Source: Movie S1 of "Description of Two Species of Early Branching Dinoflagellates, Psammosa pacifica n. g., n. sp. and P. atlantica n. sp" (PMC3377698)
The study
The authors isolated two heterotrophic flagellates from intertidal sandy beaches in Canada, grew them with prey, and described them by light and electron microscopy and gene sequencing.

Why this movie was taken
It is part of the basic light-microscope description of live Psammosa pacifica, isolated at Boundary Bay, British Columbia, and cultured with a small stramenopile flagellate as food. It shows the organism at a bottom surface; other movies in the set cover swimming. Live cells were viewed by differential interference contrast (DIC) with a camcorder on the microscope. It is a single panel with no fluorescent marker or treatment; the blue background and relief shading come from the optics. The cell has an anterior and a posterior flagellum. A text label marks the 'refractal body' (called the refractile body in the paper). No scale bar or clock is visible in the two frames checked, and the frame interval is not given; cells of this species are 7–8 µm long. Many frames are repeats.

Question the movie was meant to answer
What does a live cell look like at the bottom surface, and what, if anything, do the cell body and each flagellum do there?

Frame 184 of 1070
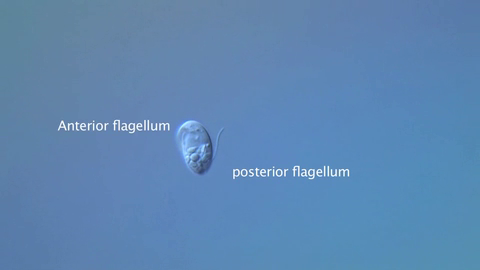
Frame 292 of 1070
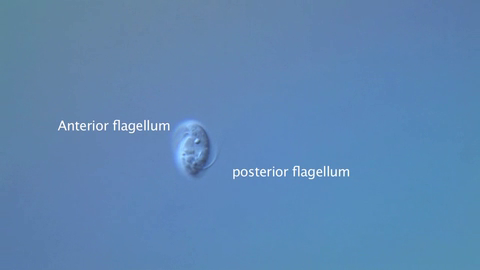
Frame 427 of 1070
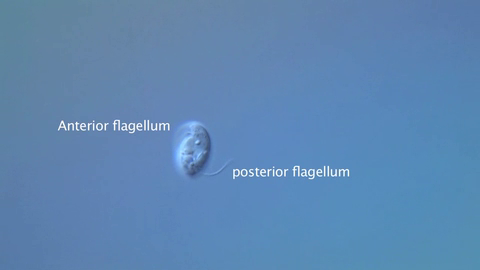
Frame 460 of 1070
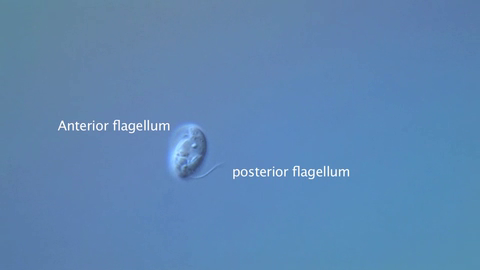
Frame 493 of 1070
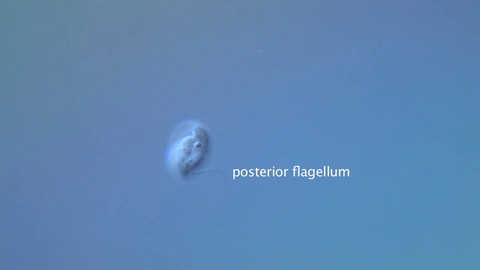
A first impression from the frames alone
Two-way rocking is rectified into one-way turning. Seen: each visible outward swing tips the body one way, and the return turns it further the other way, so the narrow end moves progressively in one direction. Established: at this scale drag dominates and inertia is negligible, so a net turn needs a non-reciprocal stroke or an asymmetric contact. The visible cycle is non-reciprocal: the flagellum curls in near the flank, swings out quickly, then returns through an S. Inference: unequal drag between the curled and extended phases, acting about an off-axis contact, works as a ratchet. It may be reorientation behaviour and not failed swimming.

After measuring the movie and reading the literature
One resting flagellate turns stepwise with flagellar strokes
In one filmed cell (1 of 3 resting cells seen), the body tips one way as the rear flagellum swings out and usually turns further the other way as it comes back, so the cell turned about 130-155 degrees in one direction during the clip; why it does so is not settled.

One of three resting Psammosa cells turns stepwise; the other two, in Movie S2, neither rock nor turn, by a method that would have seen it. Their flagella are unresolved, so they may not have been beating. No test of cause exists here: contact, a stopped flagellum and a second beating cell are all missing.

In Movie S1 the posterior flagellum curls near the flank, swings out quickly, then returns through an S. The first reader said that the body tips one way with the swing and further the other way with the return. For this cell that is mostly right. Frame-to-frame registration shows a sawtooth with 25 of 29 cycles net clockwise, adding to 134-143 degrees, or about 154 by long-axis fits. Over 13 strokes the body turned +3.0 degrees before and -6.7 after the swing, beyond all distant shifts of the stroke train. The result holds when only the inner body is used, so flagellum pixels are not the cause. Outside post-stroke windows the body turned the other way, which argues against drift or flow. Against a strict rule, only 10 of 12 stroke-to-stroke intervals were clockwise and one was about +7 degrees. A fully automatic detector found the tip in 7 of 10 strokes and the return in 10 of 10. Beyond frame 711 the flagellum is not visible and the link is inferred.

The mechanism is untested. A rough drag calculation on one hand-traced cycle gives the right order, tip then larger return, for a free cell. It is sensitive to the exposed length, and that cycle's observed net turn is only -1 to 0 degrees, so the net is not validated. A posterior contact fits the trace shape better, a mid-body one as well, and only an apex contact clearly worse. Measured pivots lie mid-body. So non-reciprocal drag is likely, an added contact is neither required nor excluded, and purposeful reorientation cannot be judged.

The paper reports periodic posterior beating at rest, little anterior movement, and a separate circling mode about the apex. Figures 1, 2 and 11 plot no motion, and no passage found mentions stroke-locked turning. The principle is known: asymmetric beats rotate Leishmania, Phytophthora zoospores and tethered sperm. Anchored Nebulomonas rotates irregularly in both directions. What is left as new is a measurement in one cell of a little-studied lineage. Filming many resting, beating cells at high speed, with the contact imaged, would decide whether the turn is general and what drives it.

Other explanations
(1) Same stroke plus an off-axis or posterior contact, the first reader's ratchet (about 20%; not excluded). FOR: in the model a posterior pin fits the trace shape best (r 0.99 against 0.93 free), and a mid-body pin or one 1 um left of it fits as well as free (0.92, 0.93); the cell stays in place. AGAINST: measured per-stroke pivots are mid-body, not posterior; free drag alone already gives a modelled net turn, so contact is not required. Only an apex pin fits clearly worse (r 0.67).
(2) Anterior flagellum or 3D rolling contributes (about 8%). FOR: the cell rolls/tilts, outline and visible granules change. AGAINST: timing follows posterior strokes; the paper says the anterior flagellum shows little movement at rest.
(3) Flow, stage rotation or drift (<3%). AGAINST: the turn sits in post-stroke windows and the rest of the time runs the other way. S2 cells staying still is only a weak control, being another recording.
(4) Image artefact, including flagellum pixels biasing the angle (<2%). AGAINST: inner-body registration gives the same or stronger result; synthetic rotations recovered.
(5) Reorientation behaviour rather than by-product: untested; no stimulus, no outcome.

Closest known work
Nearest: PMC7595685, Leishmania (opened, passages): an asymmetric power/recovery beat of one flagellum rotates the cell with fixed polarity. Same: single flagellum, one-way turning. Differs: parasite, swimming cell.
PMC9068220, Phytophthora zoospores (opened, passages): one flagellum switches to power and recovery strokes and the body rotates about a fixed point with back-and-forth steps; differs in the anterior flagellum and fast turns.
PMC5680276, tethered human sperm (opened, passages): asymmetric beat with anisotropic drag turns a tethered cell; same physics, continuous beat.
PMC13128348 (opened, passages): anchored Nebulomonas rotates irregularly in both directions.
PMC3377698 (opened, passages): same clip; periodic beating and apex circling only.
PMC3879320, PMC5029502 (opened, passages): Psammosa ultrastructure, no motility mechanics. PMC12423646 (opened, passages): flagellate fluid dynamics review, not this case. PMC12053360, uni1 Chlamydomonas rotating (abstract only).
LEFT AS NEW: the measured stroke-by-stroke rocking and net turn in one resting Psammosa cell; not the principle.

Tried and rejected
First segmentation merged labels with the cell (discarded). Text-masked ellipse fit fails after about frame 940. Ellipse and registration differ by up to about 18 deg after frame 440, probably roll and halo. Net turn against inter-stroke interval: no correlation (rho -0.23, p 0.56, 9 intervals), so it gives no support either way. Plateau velocities between strokes were mixed (+0.24, +0.01, -0.18, -0.28 deg per kept frame, n=4): too few, and two plateaus did turn cw. S2 cell B was mis-centred first, redone. My earlier statement that contact is disfavoured was withdrawn after the added pin models.

